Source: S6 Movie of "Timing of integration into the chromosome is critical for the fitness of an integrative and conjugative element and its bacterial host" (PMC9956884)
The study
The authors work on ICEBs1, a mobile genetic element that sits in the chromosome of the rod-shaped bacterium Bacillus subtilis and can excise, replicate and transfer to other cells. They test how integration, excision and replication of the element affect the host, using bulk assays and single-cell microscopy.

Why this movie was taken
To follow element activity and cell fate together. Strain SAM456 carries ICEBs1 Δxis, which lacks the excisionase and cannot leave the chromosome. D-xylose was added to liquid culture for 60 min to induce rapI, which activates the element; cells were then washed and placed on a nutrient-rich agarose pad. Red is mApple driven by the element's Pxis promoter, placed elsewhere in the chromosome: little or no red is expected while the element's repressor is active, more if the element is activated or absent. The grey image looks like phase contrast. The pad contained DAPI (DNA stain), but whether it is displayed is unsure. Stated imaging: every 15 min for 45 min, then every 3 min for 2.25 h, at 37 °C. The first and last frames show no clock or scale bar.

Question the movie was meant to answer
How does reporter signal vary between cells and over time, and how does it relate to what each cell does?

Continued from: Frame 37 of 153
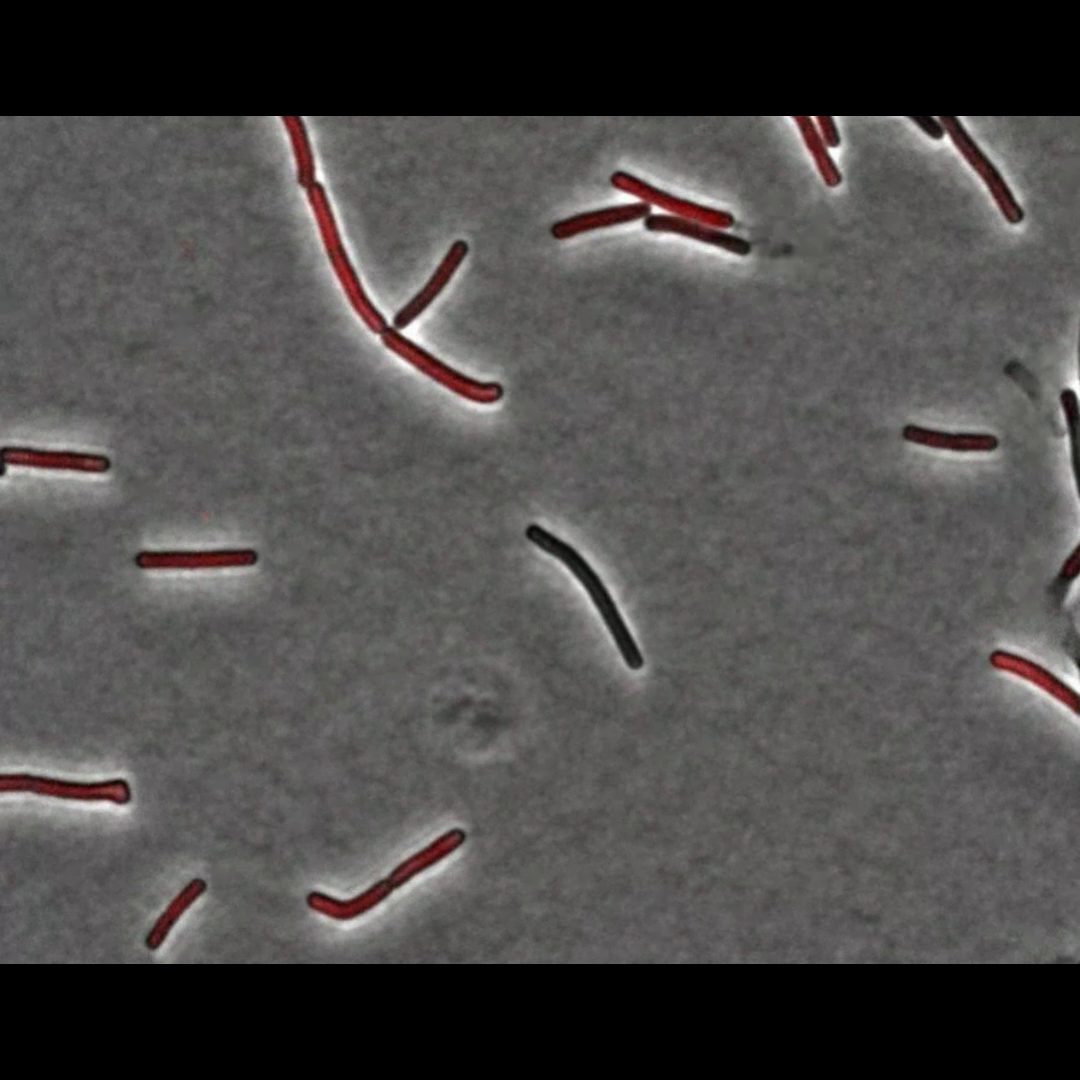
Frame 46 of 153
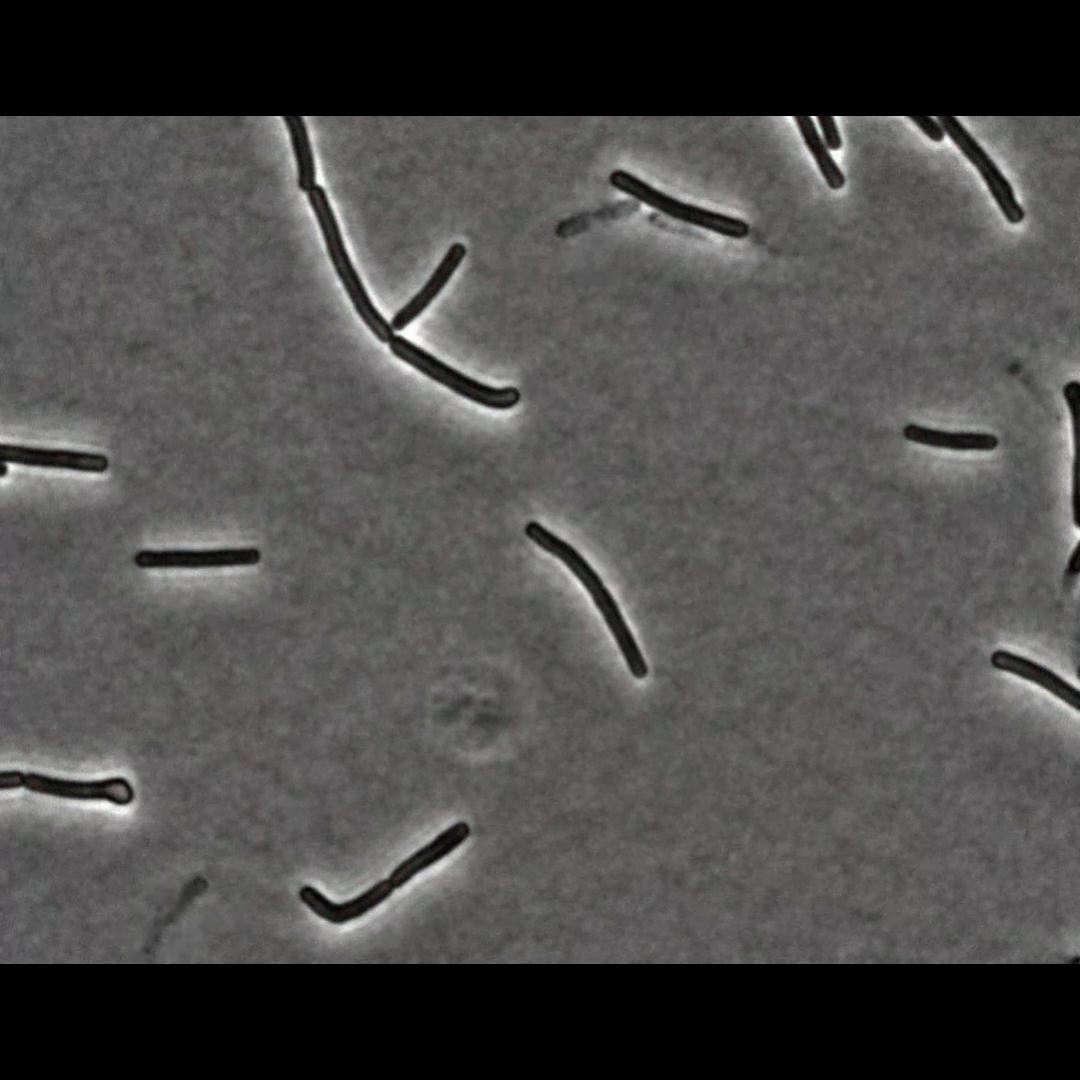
Lysis is now removing reporter-positive cells too, and those that burst had mostly stopped growing. In the upper cluster, the lower rod, weak in mApple, ruptures early. Near the end its left-hand neighbour and the short lower-left rod become pale remnants between consecutive frames. Both kept clear mApple and a dark body until then, so their envelopes held until sudden rupture rather than leaking slowly. Neither had been elongating; the left-hand neighbour first shortened by about 10% and brightened in mApple, as the lower-left rod had. Loss of wall tension several minutes before rupture may therefore be an early sign of failure, although the stalled left, right and diagonal rods remain intact.

The sole survivor of that cluster, its strongest expresser, lengthens by about 15-20%; the bent pair and top-left chain also extend. This supports strong mApple marking cells still able to make protein, but not immunity.

The rod at the lower-left edge now shows a clear division constriction and a swollen, pale pole, perhaps a weakened wall. The silent central rod grows several percent and survives. Absent mApple at the end is again a missing exposure.

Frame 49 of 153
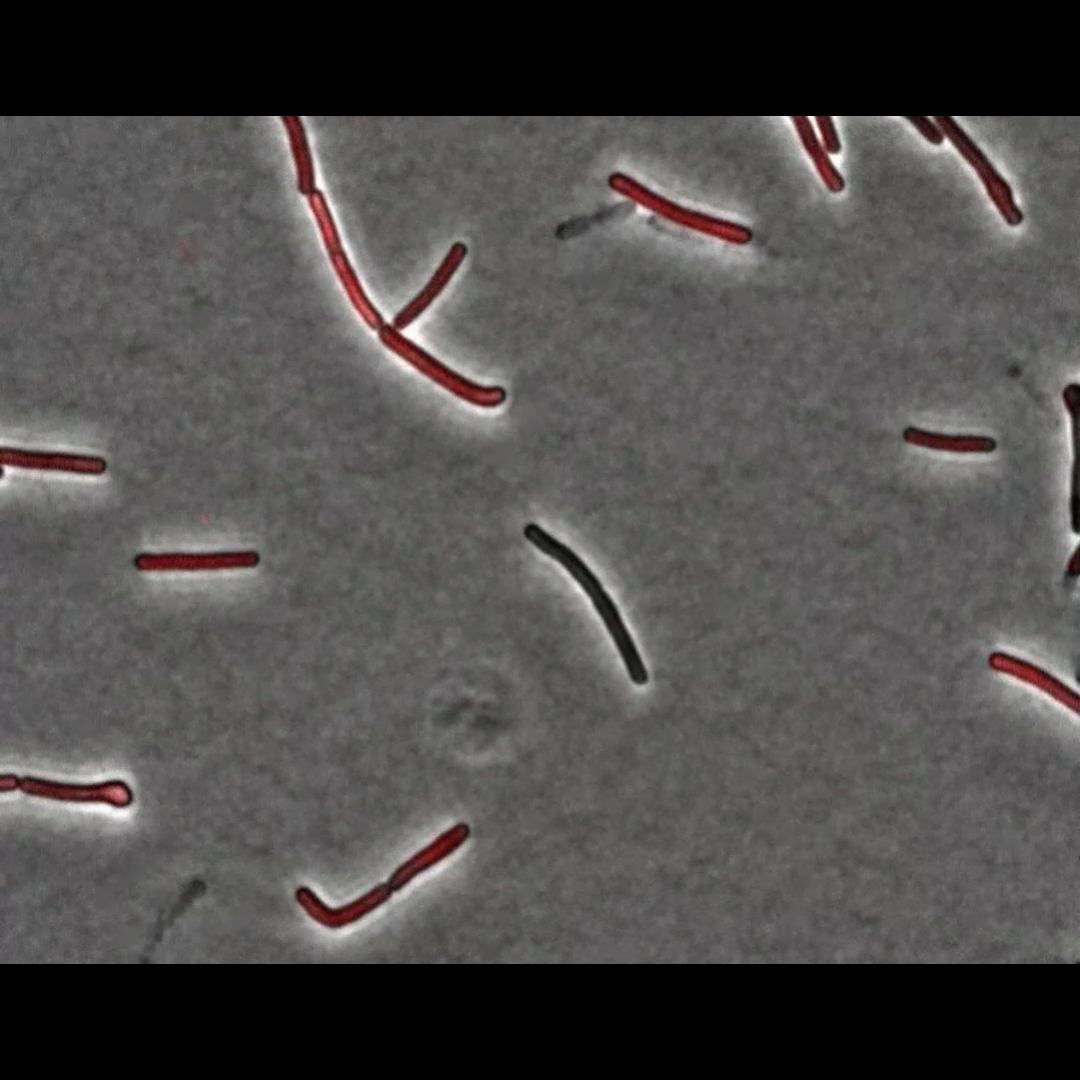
The top-left chain, until now the most reliable grower, has reversed: its tip pulls back by about a tenth of a cell length in one step. The tip cell itself keeps its length. The cell above it shortens by roughly 10% and shows a notch midway, perhaps a septum. It also looks less phase-dark yet retains mApple. Loss of turgor would let the stretched wall relax this way, as in the cells that shrank before bursting elsewhere, so its envelope may be starting to fail, although no ghost has formed. Strong Pxis activity therefore does not guarantee survival.

Reporter also appears where it had been faint. The long-silent cell at the right edge now carries weak mApple at its enlarging upper pole, and the dim cell at the top-right edge has brightened since its last exposure. Pxis may be opening late in these cells, long after the xylose was removed. In other work, the RecA-dependent damage response can also trigger ImmR cleavage by ImmA (PMC11841131); slow build-up of mApple is another explanation.

The swollen pole at lower left still contains mApple, so it holds cytoplasm despite a probably weakened wall; its apparent brightness partly reflects the paler phase image beneath. The top-right rod bulges near its end, beside a narrowing, which could be an off-centre division or local wall damage.

Elsewhere mApple ranking is preserved, the central rod remains silent and intact, and no further cell lyses.

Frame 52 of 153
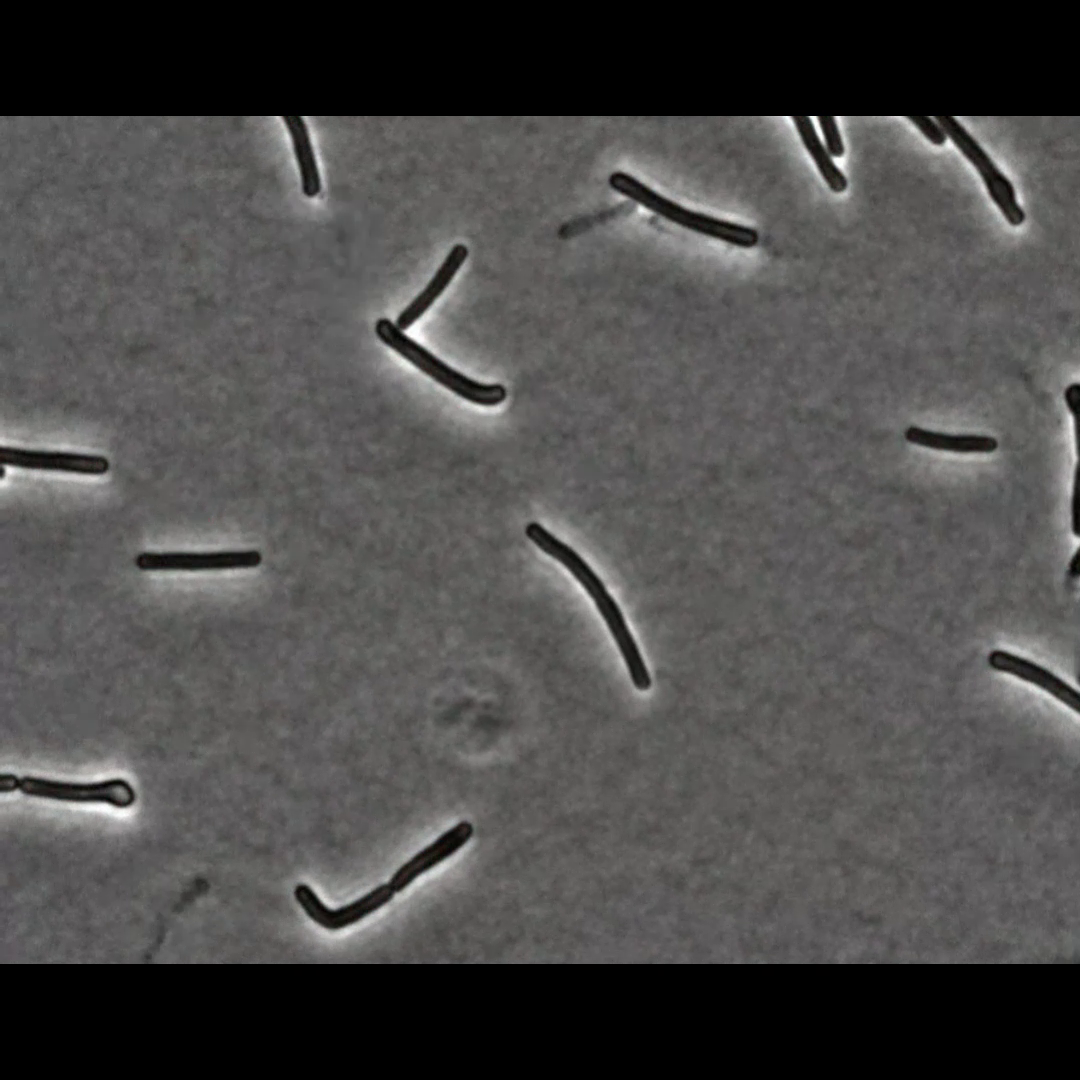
The strongly derepressed chain has lost its middle portion to lysis, so high Pxis activity did not protect these cells. Within one 3-min step the segment that had shortened and paled disappears, with almost no ghost left between two dark, intact neighbours. This supports the earlier reading that turgor was being lost before the envelope finally failed. Both halves flanking the notch vanish together, so the septum there was probably incomplete and they shared cytoplasm, although two near-simultaneous ruptures are possible. The neighbours survive because finished septa sealed them off.

A cell can therefore burst leaving little residue, so the earlier ghostless disappearances may also have been lysis.

The swollen pole at lower left, seen without mApple signal, has a pale interior inside a dark rim, consistent with dilute cytoplasm behind a weakened wall. The silent central rod lengthens slightly and remains intact. mApple's loss everywhere at once is again a missing exposure.

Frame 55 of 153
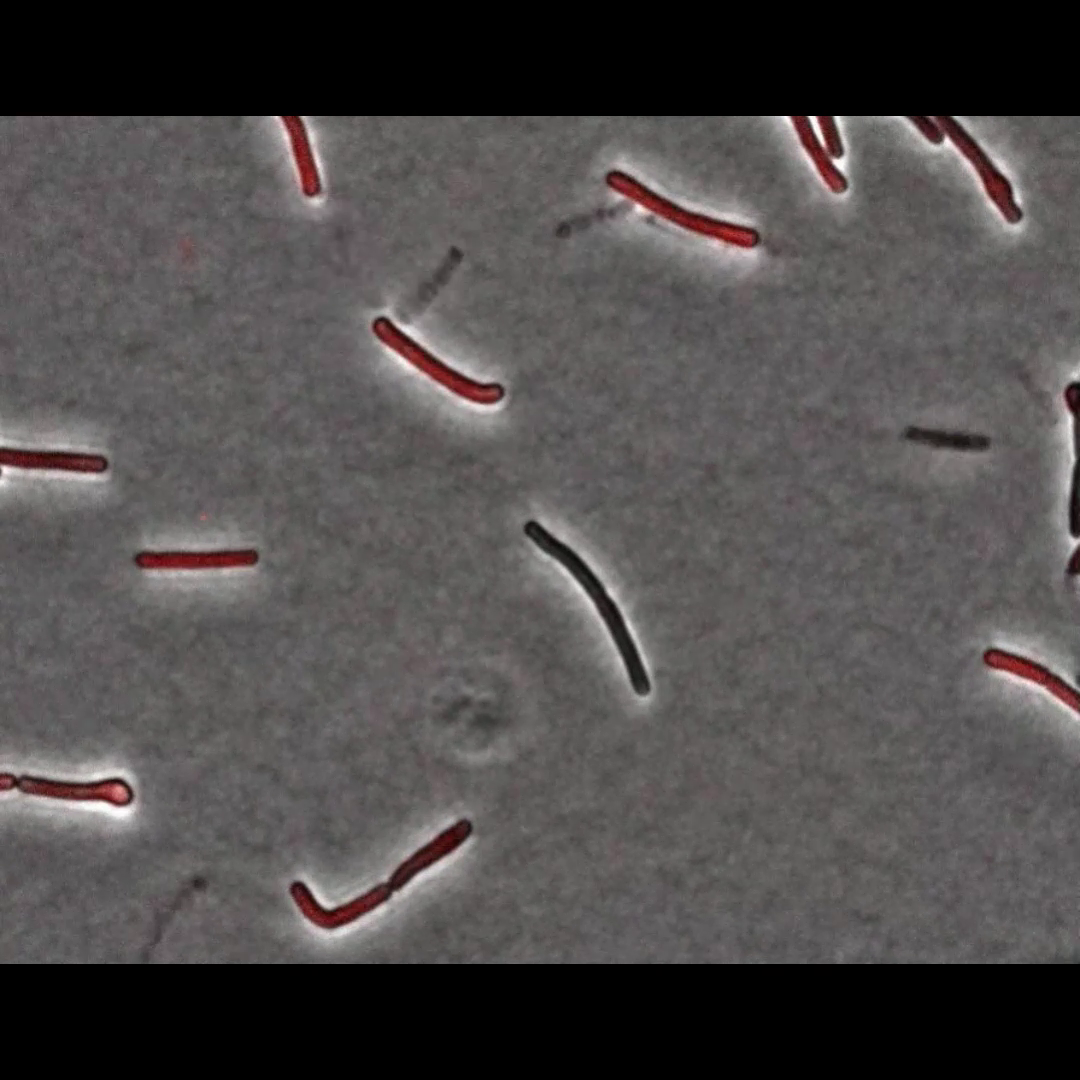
Two of the three long-stalled rods have now died, which strengthens the link between growth arrest and later lysis. Within one 3-min step the dim diagonal rod becomes a pale, granular ghost and the isolated right-hand rod turns grey and loses its phase halo. The right-hand rod had carried moderate mApple and now shows none while its neighbours' signal returns, so this is real loss of protein and not a missing exposure. Its envelope has probably been breached enough to release soluble cytoplasm, while denser material, perhaps wall and nucleoid, stays behind. The diagonal rod may have ruptured more completely, or simply held less.

Because one victim was dim and the other brighter, mApple level still does not predict death. The third stalled rod, at left, remains intact and is brighter than at its previous exposures without having elongated, so arrest has not stopped it accumulating reporter.

The two edge cells that brightened late continue to do so: mApple in the right-edge cell is concentrated at its swollen upper pole, and a constriction now separates this part from a dimmer lower part. The chain's surviving members keep strong mApple, as does the swollen pole at lower left, so that cell still retains cytoplasm despite its paleness. The silent central rod lengthens by a few percent.

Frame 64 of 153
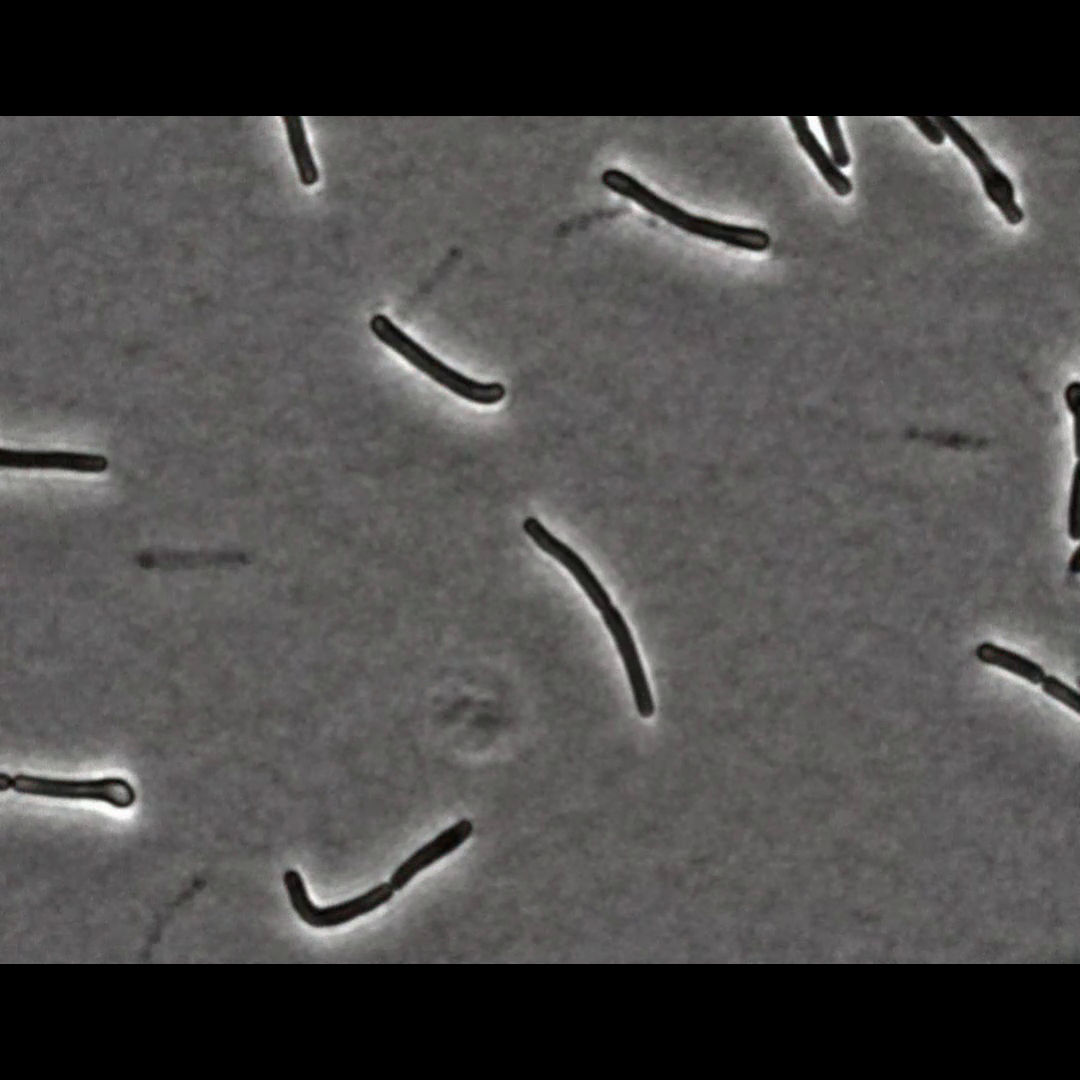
All three long-stalled rods have now lysed: the left one, intact and clearly mApple-positive until then, becomes a grey ghost in a single step. It shows no mApple when its neighbours' signal returns, so soluble protein escaped while denser envelope or nucleoid material probably stayed. This strengthens the link between growth arrest and later rupture. The right-hand ghost also thins to granules, as remaining contents disperse or are digested.

Other derepressed cells still function: the upper cluster's survivor extends by almost 10%, and the strongly positive right-edge rod forms a distinct division constriction. The surviving former tip cell of the top-left chain, however, has almost stopped elongating, which may put it at risk. The top-right rod bulges more strongly just behind its end, so its narrowing now looks more like local wall failure than division.

The silent central rod gains roughly 10% in 9 min and shows a faint midcell kink, perhaps a septum. Slow at first, it now grows steadily with Pxis apparently repressed, doubling in about an hour against nearly three hours at its initial pace.

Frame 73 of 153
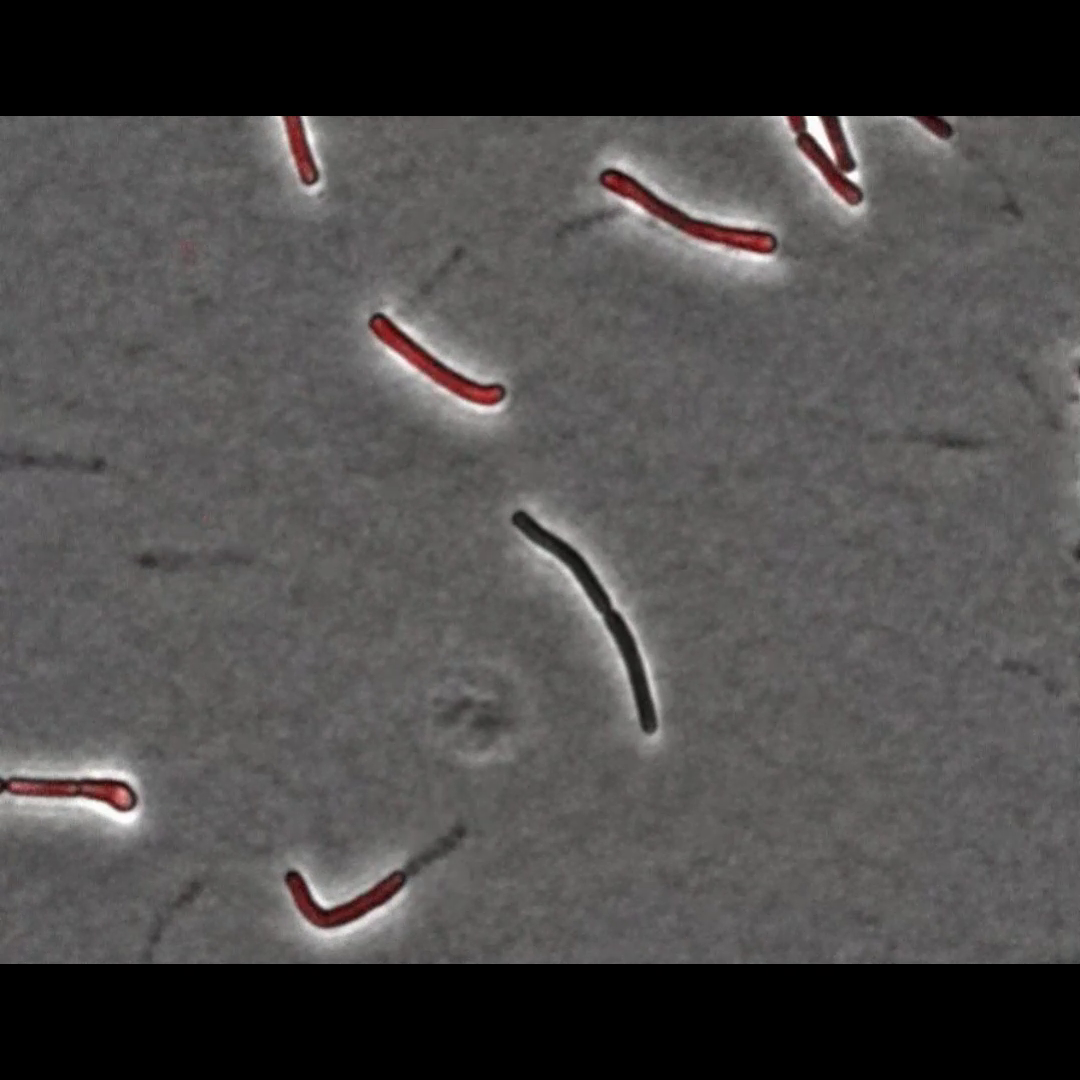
Lysis keeps cutting the population down. The intact rod at the left edge and both visible cells of the strongly positive, newly constricted right-edge rod rupture first. That right-edge pair had still been growing and dividing, so long arrest is not a requirement for rupture. Later, the bulged top-right rod and one half of the bent lower pair burst, all losing their dark bodies between neighbouring time points. The top-right rod still held mApple while bulging, so this supports local wall failure there as the prelude to rupture. The bent pair's surviving half keeps its mApple and dark body, showing that its division septum had sealed; the lost half was the dimmer sister. The two daughters of the once-silent right-edge cell, one with a swollen, late mApple-positive pole, also disappear within one step, but they may have left view.

At lower left, a crosswall now separates the swollen pole, which keeps its mApple: even a deformed cell can apparently still divide. The former chain tip cell stays intact without elongating.

The silent central rod lengthens by about 13% and its midcell constriction deepens, so it is dividing. Continued Pxis repression probably spares it from in-place replication, although one cell cannot prove this.

